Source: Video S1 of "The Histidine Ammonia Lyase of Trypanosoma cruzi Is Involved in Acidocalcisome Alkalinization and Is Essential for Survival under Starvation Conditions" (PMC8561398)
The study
HAL converts histidine into urocanate and ammonia. The authors ask where HAL is in the parasite, whether it binds polyphosphate, and whether its activity affects the pH of acidocalcisomes, acidic organelles that store polyphosphate and calcium.

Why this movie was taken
It is a live pH test in intact epimastigotes (insect-stage form) settled on polylysine-coated dishes. They express HAL fused at its C terminus to DsRed (red, pH insensitive) and pHluorin (green, quenched at acidic pH, about 5.6 or below); both together look yellow. Single panel, fluorescence overlaid on a DIC transmitted-light image, 63x objective. Propionic acid (sodium propionate, 20 mM final) is added at about 30 s and L-histidine (16 mM final, stock at about pH 9) at about 1 min 30 s (a figure legend says 120 s). Recording lasts about 5 min (301 frames, so probably about 1 s apart); no clock is printed. Adding liquid can move the cells or shift focus. Scale bar 15 µm.

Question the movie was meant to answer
Do the green and red signals change after each addition, and if so, when, in which direction and where in the cells?

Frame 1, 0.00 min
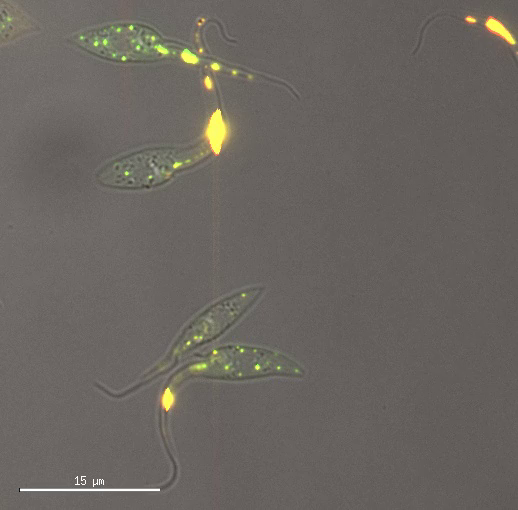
These *Trypanosoma cruzi* epimastigotes are at rest before either addition, and their HAL fusion still emits strongly from pHluorin, so much of the tag sits in surroundings less acidic than its quenching range. Each parasite has a spindle-shaped body that tapers forward into a free flagellum. Small HAL puncta are scattered through the bodies, as expected for acidocalcisomes, although no separate organelle marker confirms this. They are dominated by pHluorin, which could mean a mildly acidic lumen, a tag facing the cytosol, or DsRed that is immature or weakly displayed.

Much larger deposits, strong in both reporters, lie inside the narrow anterior region and dot some flagella, without a clear bulge in the transmitted-light outline. These are probably accumulations of overexpressed fusion, perhaps favoured by DsRed's tendency to oligomerize, rather than ordinary acidocalcisomes. The brightest are saturated, so modest pH changes there could be hidden and their glow makes them look larger than they are.

Propionic acid crosses membranes in its protonated form and releases protons inside, which should dim pHluorin while sparing DsRed. HAL then splits histidine into urocanate and ammonia; ammonia binds protons, so pHluorin should recover wherever the pH rises. The alkaline histidine stock could also contribute, so recovery alone would not prove HAL activity.

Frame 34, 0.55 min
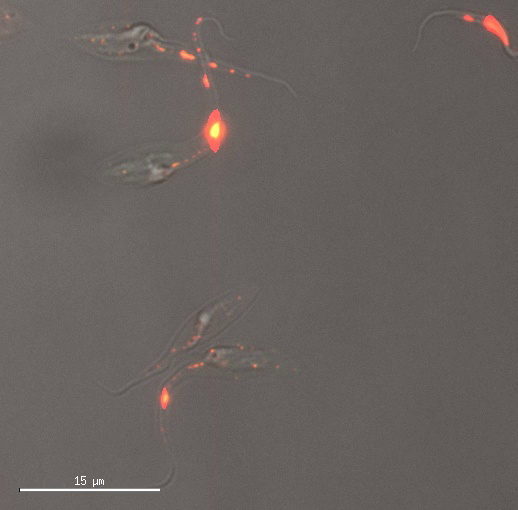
Acid has now reached the HAL fusion throughout these epimastigotes. pHluorin stays steady until 0.52 min, just after the scheduled propionic acid addition, then collapses within two seconds. Flagellar spots go first: at 0.53 min they keep only about 30–50% of their pHluorin, while three of the four fully visible bodies still hold about 75–85%. By 0.55 min body puncta, diffuse body signal, anterior deposits and flagellar spots are all down to about 5–20%, while most DsRed persists in the same structures. The bodies blur as focus shifts, but defocus alone would not remove pHluorin so selectively.

Undissociated propionic acid probably crosses the membranes within seconds and releases protons faster than buffering and proton pumps can remove them. The thin flagella probably acidify first because they have more membrane for their volume, or simply because acid reached them first. Because every site responds, the quenching does not tell whether the tag faces the acidocalcisome lumen or the cytosol. The core of the largest deposit still shows pHluorin, probably because so much fusion protein is packed there that even the quenched signal remains bright.

The puncta now reveal DsRed, so their earlier pHluorin dominance reflected masking at least partly, rather than absent or immature DsRed. DsRed had already faded by roughly a fifth or more before the acid while pHluorin held, so it is bleaching.

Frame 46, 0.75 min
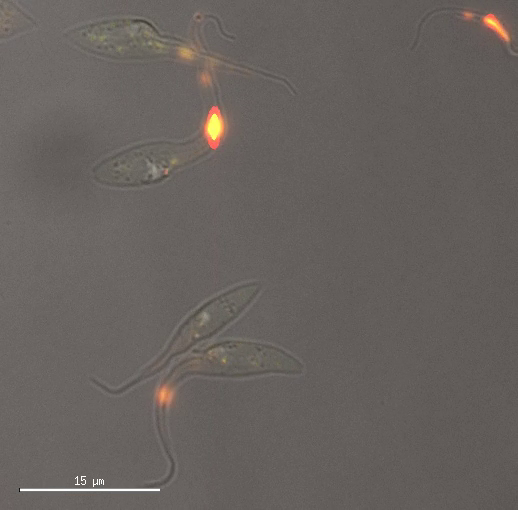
The parasites partly reverse the acid quenching within seconds. pHluorin begins returning at 0.58 min and by 0.62–0.65 min reaches about 25–50% of its pre-acid level, while DsRed persists. Measured against its own resting signal, recovery is broadly shared by body puncta, anterior deposits and flagellar spots; several flagellar deposits look DsRed-dominated mainly because they carry more DsRed.

This precedes the scheduled histidine addition, so added histidine probably did not cause it. A concentrated acid pulse may have diluted as the dish mixed, and cytosolic buffering and plasma-membrane proton pumps could also help. Acidocalcisome pumps move protons into the lumen, so they would work against recovery there. The response therefore fits a cytosol-facing tag somewhat better, but mixing could relieve both compartments.

From about 0.65 to 0.73 min pHluorin slips back by roughly 10–30%. In anterior and flagellar deposits DsRed holds or rises slightly meanwhile, so a mild second acidification is more likely there than defocus, perhaps as more acid mixed in. At 0.75 min focus is lost and the puncta blur in both reporters. The pH baseline is unsettled, so any later histidine effect must exceed this spontaneous recovery.

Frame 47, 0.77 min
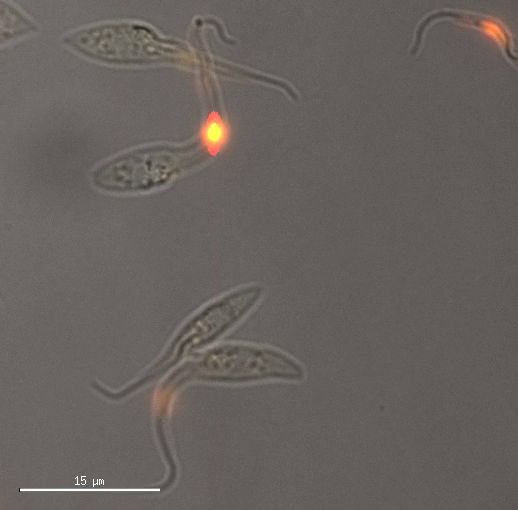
The parasites show no pH response that can be separated from focus over this roughly one-second step. HAL puncta in the topmost cell nearly vanish, and the anterior and flagellar deposits become dimmer and more diffuse. DsRed, which does not respond to pH, falls along with pHluorin, while the cell outlines broaden and all the cells shift slightly together. Fusion protein could not plausibly be degraded or redistributed at so many sites this quickly, so the puncta have most likely left the focal plane.

In the largest deposit, the pHluorin-rich core shrinks while DsRed keeps nearly its full extent. Slight renewed acidification could do this, but so could blurring of a saturated signal whose two reporters differ in brightness, so it is weak evidence.

The bodies keep their spindle shape and the flagella their positions, with no sign of swelling or lysis. Propionic acid has therefore not visibly disrupted these cells, and histidine is not yet due.

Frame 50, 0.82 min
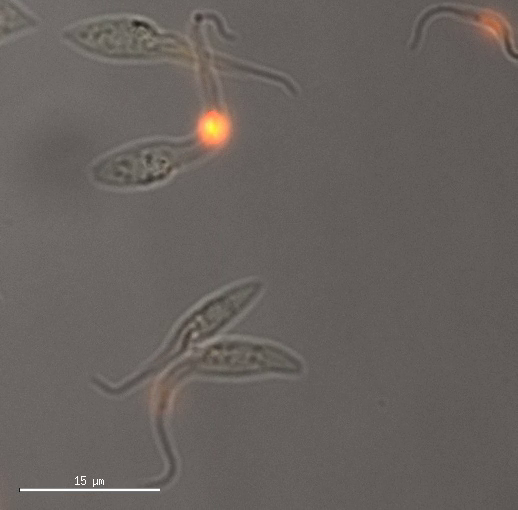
The epimastigotes show no sustained pH change before histidine is due. pHluorin brightens across several cells at 0.78 min, in the topmost body, its anterior region, the lower flagellar deposit and the core of the largest deposit, while DsRed hardly changes. It falls back by 0.80 min. Such a brief, synchronous swing is more likely signal fluctuation than a real proton flux, so the core shrinkage I called weak evidence of renewed acidification at 0.77 min should be discounted.

The largest deposit then loses its saturated, elongated core and becomes a softer, rounder spot, with DsRed dimming alongside pHluorin. Other deposits also fade as the cells shift together, so the fusion protein is probably still there but moving further out of focus. pHluorin persists in the large deposit, so its tag is not fully quenched. Bodies and flagella keep their shape, without visible swelling or lysis under the acid load.

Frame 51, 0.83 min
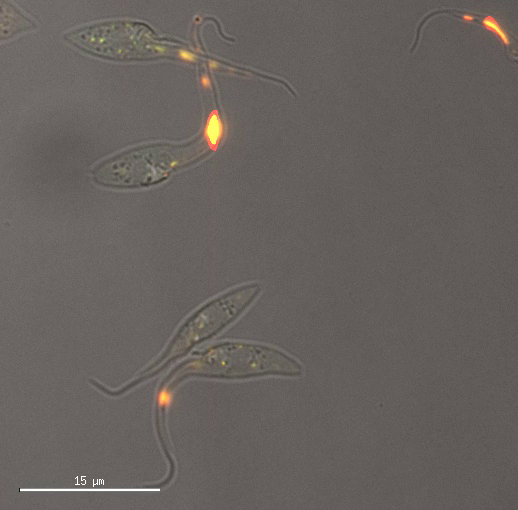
The HAL fusion was still in place all along: as the parasites return to sharp focus, body puncta, anterior deposits and flagellar spots reappear within about one second, in both reporters and with crisp cell outlines. Protein synthesis or transport could not refill so many sites so fast, which supports the earlier reading that the puncta had left the focal plane. The return of pH-insensitive DsRed at the same moment also means this brightening is not in itself an alkalinization.

The sharp view does show the pH state before histidine is due. pHluorin is at about 20–45% of its pre-acid level in every cell, so these sites are neither fully quenched nor restored. The lower flagellar spot and the upper-right cell's deposit remain DsRed-dominated, but they have regained as large a share of their resting pHluorin as the body puncta, so their appearance reflects more DsRed rather than a more acidic site. Diffuse body signal is faint, so some acid load probably persists. This in-focus state is the fairer baseline for histidine.

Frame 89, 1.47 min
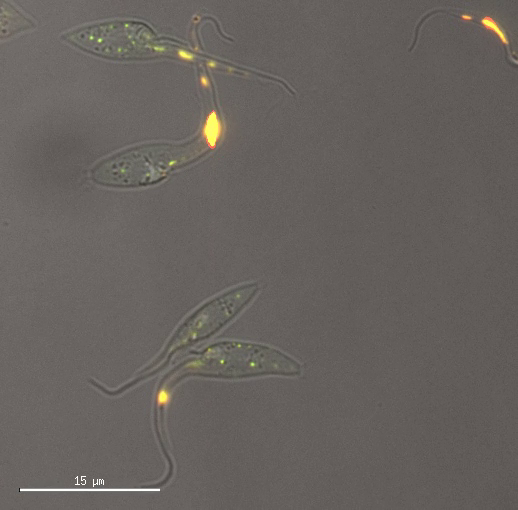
The parasites are steadily shedding their acid load before histidine is due. pHluorin rises gradually over about 38 s with focus sharp, from about 20–45% to about 37–55% of its pre-acid level, in puncta, anterior deposits and flagellar deposits. The lower flagellar spot and the upper-right cell's deposit, DsRed-dominated at 0.83 min, reach about half of their pre-acid pHluorin, no slower than the bodies. The lower-right cell lags instead: its body and flagellar deposit barely change until about 1.15 min, then catch up.

The shared rise fits pH homeostasis. Epimastigotes are known to extrude protons and to hold their cytosol near pH 7.4 (PMC6974456), so plasma-membrane proton pumps probably export protons while buffering absorbs the rest. Continued dilution of the acid could contribute, as could HAL acting on the cells' own histidine, which this movie cannot test. Some DsRed bleaching shifts the balance, but would not brighten pHluorin.

Because pHluorin is still climbing, 0.83 min is not a stable baseline after all; a histidine effect must now exceed this existing slope.

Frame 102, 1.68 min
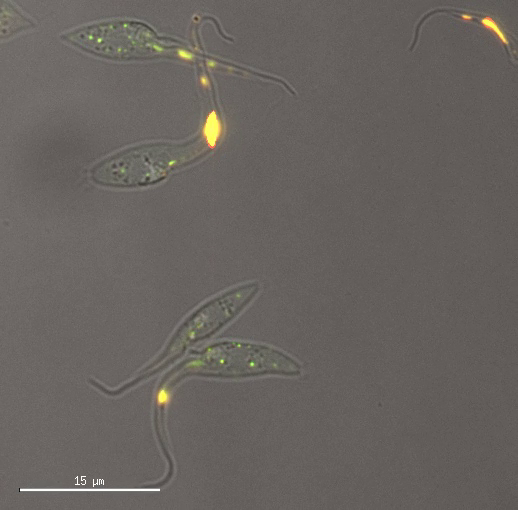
The parasites show no abrupt pH response around the scheduled 1.5 min histidine addition; their HAL sites keep recovering slowly from the acid load. pHluorin still edges upward at most sites, to about 35–60% of its pre-acid level, most clearly in the lower-right cell's body and flagellar deposit. Small puncta, the topmost cell's anterior deposit and the small flagellar spots also lose a little DsRed, so the shift toward pHluorin mixes real recovery with DsRed bleaching. The largest deposit is saturated and could hide a modest change.

The cells also stay in place and almost in focus, unlike the blur and collective shift that accompanied propionic acid. Histidine has therefore probably not reached them yet. If it has arrived, uptake and HAL turnover have not yet produced enough ammonia to show. From here, pHluorin brightness itself is a safer pH guide than its ratio to DsRed.

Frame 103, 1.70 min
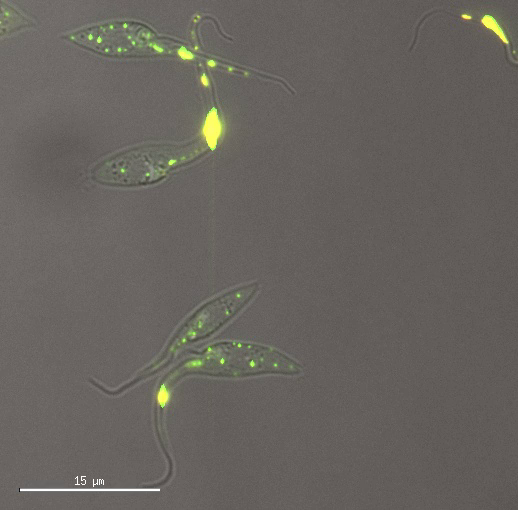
The parasites' HAL sites brighten abruptly in pHluorin within about one second, as expected if their surroundings suddenly became less acidic. The signal roughly doubles in body puncta, anterior deposits and flagellar spots of every cell, including faint spots along the flagella, after gaining only a few percent in the previous ten seconds. DsRed rises far less, probably through overlap with the brighter pHluorin. In the largest deposit pHluorin now extends past the former DsRed rim, which reflects brighter saturated signal rather than growth. Cells stay almost in place and in focus, so refocusing is an unlikely cause.

Arriving histidine is the likely trigger, about 12 s after the scheduled time. Ammonia from HAL could bind protons, but uptake and catalysis would have to be very fast everywhere, and HAL works best at pH 8–10 (PMC12203737), so an acid-loaded cell would favour it poorly at first. The alkaline stock offers a quicker route: raising external pH would draw propionic acid back out of the cells. The two cannot be separated here, and an illumination or detector jump stays possible unless the rise persists, given the transient at 0.78 min.

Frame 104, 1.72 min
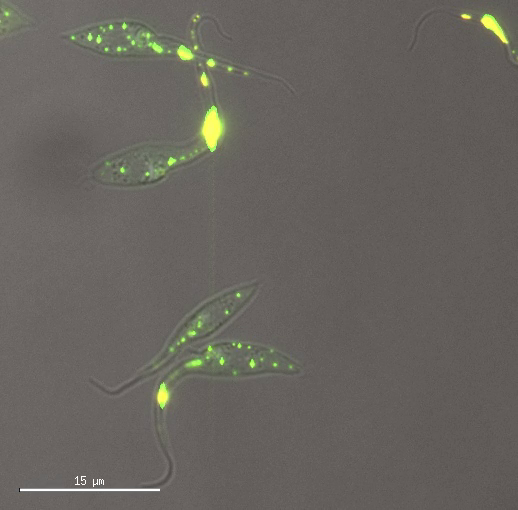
The parasites' HAL sites go on gaining pHluorin for a second consecutive step, so the brightening at 1.70 min was not a single-frame detector jump, though two seconds do not yet prove a lasting alkalinization. The bodies gain about a further 35–50%, against roughly 10% in the flagellar deposits, which had risen first or are limited by saturation. Weak puncta become clear along the narrow anterior region and at the posterior end of the cell carrying the largest deposit. These sites probably held HAL already, since new protein could not be made and delivered in a second.

Most sites are now at or above their pre-acid pHluorin. The cell outlines lose some contrast, much as when acid was added, so liquid may be reaching the dish and shifting focus slightly. Focus cannot account for the gain, because DsRed barely brightens in the flagellar deposits and rises less than pHluorin in nearly every body. The upper-right cell's flagellar spot also gains pHluorin with almost no DsRed change, which fits a real pH rise there. Bodies and flagella stay in place. Whether the alkaline stock or HAL-derived ammonia drives the rise remains unresolved.

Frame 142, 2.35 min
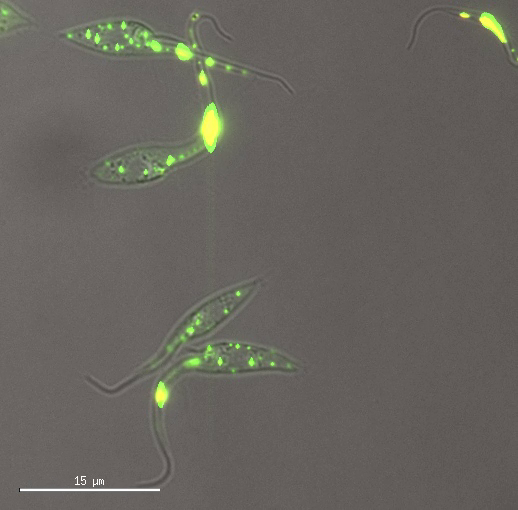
The parasites hold the pHluorin gain that began at 1.70 min, so a lasting rise in pH around the HAL fusion is now much more likely than a brief fluctuation. pHluorin climbs by a further 10–40% from 1.72 min until about 1.9–2.0 min, then changes little. It settles at about 1.25–1.9 times its pre-acid level, with focus as sharp as at rest, so the fusion's surroundings have become less acidic than before the acid. Diffuse pHluorin strengthens in the bodies and in the narrow anterior of the cell with the largest deposit. This suggests that the cytosol takes part, although glow from neighbouring puncta contributes.

The early, fast rise and later plateau fit a new balance between proton removal and re-entry, but saturation could hide further alkalinization in the largest deposits. HAL-derived ammonia and the alkaline stock both remain possible causes.

DsRed fades slowly from about 1.9 min: its overlap with pHluorin shrinks in the largest deposit and the topmost cell's anterior, probably from bleaching. The upper-right flagellar deposit still shows DsRed, but its pHluorin has also risen to about 1.5 times its pre-acid level, so it shares the pH rise. No second step appears around 2.0 min.

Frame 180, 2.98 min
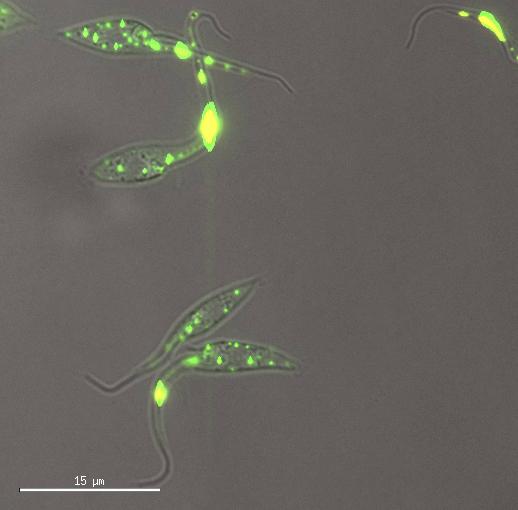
The parasites hold the pH they reached after the 1.70 min rise. pHluorin stays about level for another 38 s in body puncta, diffuse body signal, and anterior and flagellar deposits, with no relapse and no second step. The rise therefore looks like a sustained shift rather than a pulse that mixing or proton pumping soon erased.

Both candidate causes predict this. With millimolar histidine still available, HAL could keep supplying ammonia to balance proton re-entry, while a medium made alkaline by the stock would stay so. If the tag faces the acidocalcisome lumen, something must still be offsetting the organelle's proton pumps; a cytosol-facing tag would not need this. Saturated deposits could still hide slow change.

DsRed weakens slightly in the lower flagellar deposit, probably from continued bleaching. Puncta keep their places within each body as the cells drift slightly together, so HAL is not visibly redistributing, and the bodies show no swelling or lysis.

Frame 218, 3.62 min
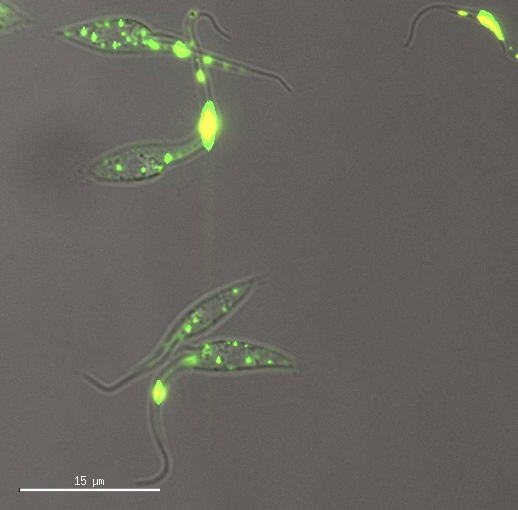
The parasites keep the pH they reached after 1.70 min, now for nearly two minutes. pHluorin stays about level in body puncta, diffuse body signal, and anterior and flagellar deposits, with no relapse and no further step. Proton entry and removal around the tag therefore seem balanced, though a constant signal cannot show whether HAL is still making ammonia or the alkaline medium alone holds the pH. Slow change in the saturated deposits would still be missed.

DsRed fades a little more in the lower flagellar deposit and in the small flagellar spot beyond the largest deposit, without matching pHluorin gain, so bleaching remains the likeliest cause.

HAL puncta keep their places, and the bodies show no swelling or lysis. The flagella also hold the same bends. Polylysine adhesion probably restrains them, but without beating, motility cannot confirm that the cells remain energised; intact shape alone is weaker evidence of health.

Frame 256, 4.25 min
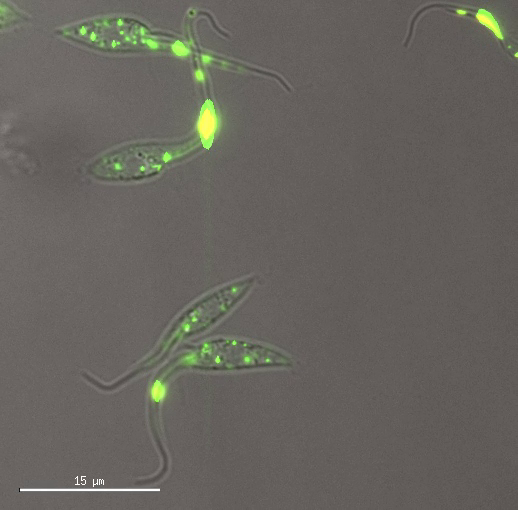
The parasites still hold the pH they reached after 1.70 min, now for about two and a half minutes. pHluorin stays nearly level in body puncta, diffuse body signal, and anterior and flagellar deposits. A brief burst of ammonia would be expected to reverse: as NH3 leaked out, ammonium would release its protons again and quench pHluorin. No such rebound appears, so either HAL keeps supplying ammonia or the alkaline medium holds the pH; this movie cannot tell which.

DsRed shrinks a little further within the lower flagellar deposit without clear pHluorin gain, consistent with continued bleaching.

HAL puncta keep their places, and the bodies stay spindle-shaped without swelling or lysis. The attached flagella still do not visibly beat. Blurred, unlabelled objects like those that crossed the field between about 2.6 and 3.3 min pass above the cells again from about 4.03 min, and one comes to rest near the cell with the largest deposit. They could be unattached parasites or drifting debris, so they say nothing firm about viability.

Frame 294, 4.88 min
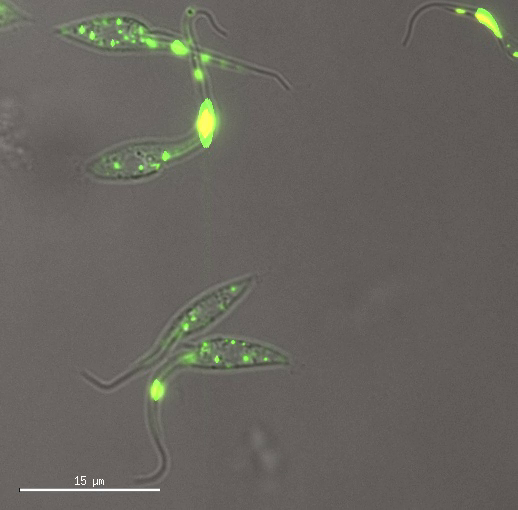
The parasites near the end of the recording close to the pH they reached after 1.70 min, now held for just over three minutes. pHluorin drifts down by less than about 10% in this interval, most in the lower pair of bodies and the small flagellar spots. That is too slow for a proton rebound and fits bleaching or slight focus drift, though slow re-acidification is not excluded. Acid entry, proton export and whatever raised the pH therefore appear nearly balanced, although saturated deposits could hide slow change.

Over the whole movie, propionic acid quenched pHluorin at every visible site within seconds. The cells regained roughly 35–60% of their pre-acid signal before the fast rise near 1.70 min, which persisted and carried pHluorin above its starting level. That order fits HAL releasing ammonia, but the alkaline stock could produce the same rise; a pH-matched addition without histidine, or cells lacking active HAL, would be needed to separate them. Nor does the shared response place the tag inside acidocalcisomes.

DsRed has faded further in the lower flagellar deposit without matching pHluorin gain, consistent with bleaching. HAL puncta keep their places and the bodies stay intact. The attached flagella still do not visibly beat, but they were equally still before the acid, so their stillness is no sign of damage by either addition.

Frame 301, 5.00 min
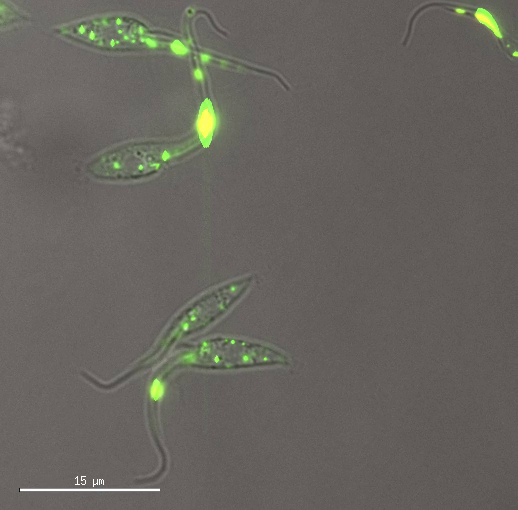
The parasites show no further pH change over these last seven seconds. pHluorin in body puncta, diffuse body signal, and anterior and flagellar deposits varies little more than the flicker between neighbouring frames, and DsRed is also steady. The balance reached after 1.70 min therefore lasts to the end of the recording, with its cause, HAL-derived ammonia or the alkaline stock, still unresolved. Unquenched pHluorin shows that the tag's surroundings are less acidic than during the acid load; without a pH calibration it does not show that they are alkaline.

An unlabelled, out-of-focus object moves toward the lower pair of cells at roughly 2 µm per second, changing shape before it fades. It could be a swimming parasite or material carried by flow. The attached cells keep their outlines, flagellar bends and HAL puncta in place as it passes.

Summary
HAL splits histidine into urocanate and ammonia, and ammonia binds protons. In these epimastigotes the HAL fusion sits in body puncta, faint diffuse signal, and large anterior and flagellar deposits. Its pHluorin was bright at rest (0.00 min). It began to fall at 0.53 min, first in flagella, and by 0.55 min, just after the scheduled propionic acid addition, had dropped to about 5–20% at every site while most DsRed persisted, as expected if the acid entered and released protons.

Recovery began at 0.58 min, reached about 25–50% of the pre-acid level by 0.65 min, slipped back slightly, and was then obscured by lost focus (0.75–0.82 min). From 0.83 min pHluorin climbed slowly to about 35–60% by 1.68 min, probably through proton export, buffering and dilution of the acid. It doubled abruptly at 1.70 min, near the expected histidine addition, rose until about 1.9–2.0 min to 1.25–1.9 times its pre-acid level, then nearly held to 5.00 min. Ammonia from HAL or the alkaline stock could explain this rise. DsRed faded from the start, probably by bleaching, apart from a small rise with pHluorin at 1.70 min that is probably signal overlap. Puncta kept their places and bodies stayed intact.

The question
The movie answers the question about signal changes clearly for both additions. pHluorin fell by 0.55 min across bodies, anterior regions and flagella, while DsRed largely remained. The 0.82 min frame is not good evidence of quenching, because both reporters are out of focus. pHluorin rose at the same sites at 1.70 min and stayed high at 2.98 and 5.00 min; cell sharpness before and after the step was similar, so refocusing does not explain it. However, partial recovery preceded histidine, no clock marks the additions, and bleaching biases the ratio to DsRed. The companion glutamate/histidine movie also shows partial recovery after quenching, then a large sustained rise late in the sequence where histidine is expected, but it does not match the pH of the stocks. The movie therefore shows a further pH rise around histidine addition, but not that HAL caused it or that it occurred inside acidocalcisomes.

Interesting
Flagellar HAL spots lost pHluorin about one second before most bodies did. Thin flagella have more membrane for their volume, so acid may fill them sooner, or it may have reached them first. I am fairly sure of the order but it rests on one frame. Faster imaging during controlled perfusion would test this.

Parasites recovered partly before histidine was due, at all sites, with the lower-right cell later than the others. This could reflect pH homeostasis. I am confident of the recovery, but not its cause. Perfusing acid at constant concentration, with and without proton-pump inhibitors, would separate pumping from dilution.

pHluorin ended brighter than at rest at every measured site, so pH probably overshot its starting value. pHluorin already reaches more than 70% of its maximum at neutral pH (PMC4474633), so gains above about 1.4-fold suggest a resting pH below neutral around the tag, if the display is linear. Calibrating pHluorin in situ and adding pH-matched buffer, or histidine to catalytically dead HAL, would test this. Protease protection in selectively permeabilised cells could show which side of the acidocalcisome membrane the tag occupies.

Large HAL deposits fill parts of the anterior region and dot flagella, beyond ordinary acidocalcisome puncta, without visibly widening the cell outline. They are probably overexpression or DsRed aggregates, though a real flagellar pool is possible. Endogenous tagging with a small epitope, alongside acidocalcisome and flagellar markers, would distinguish these.

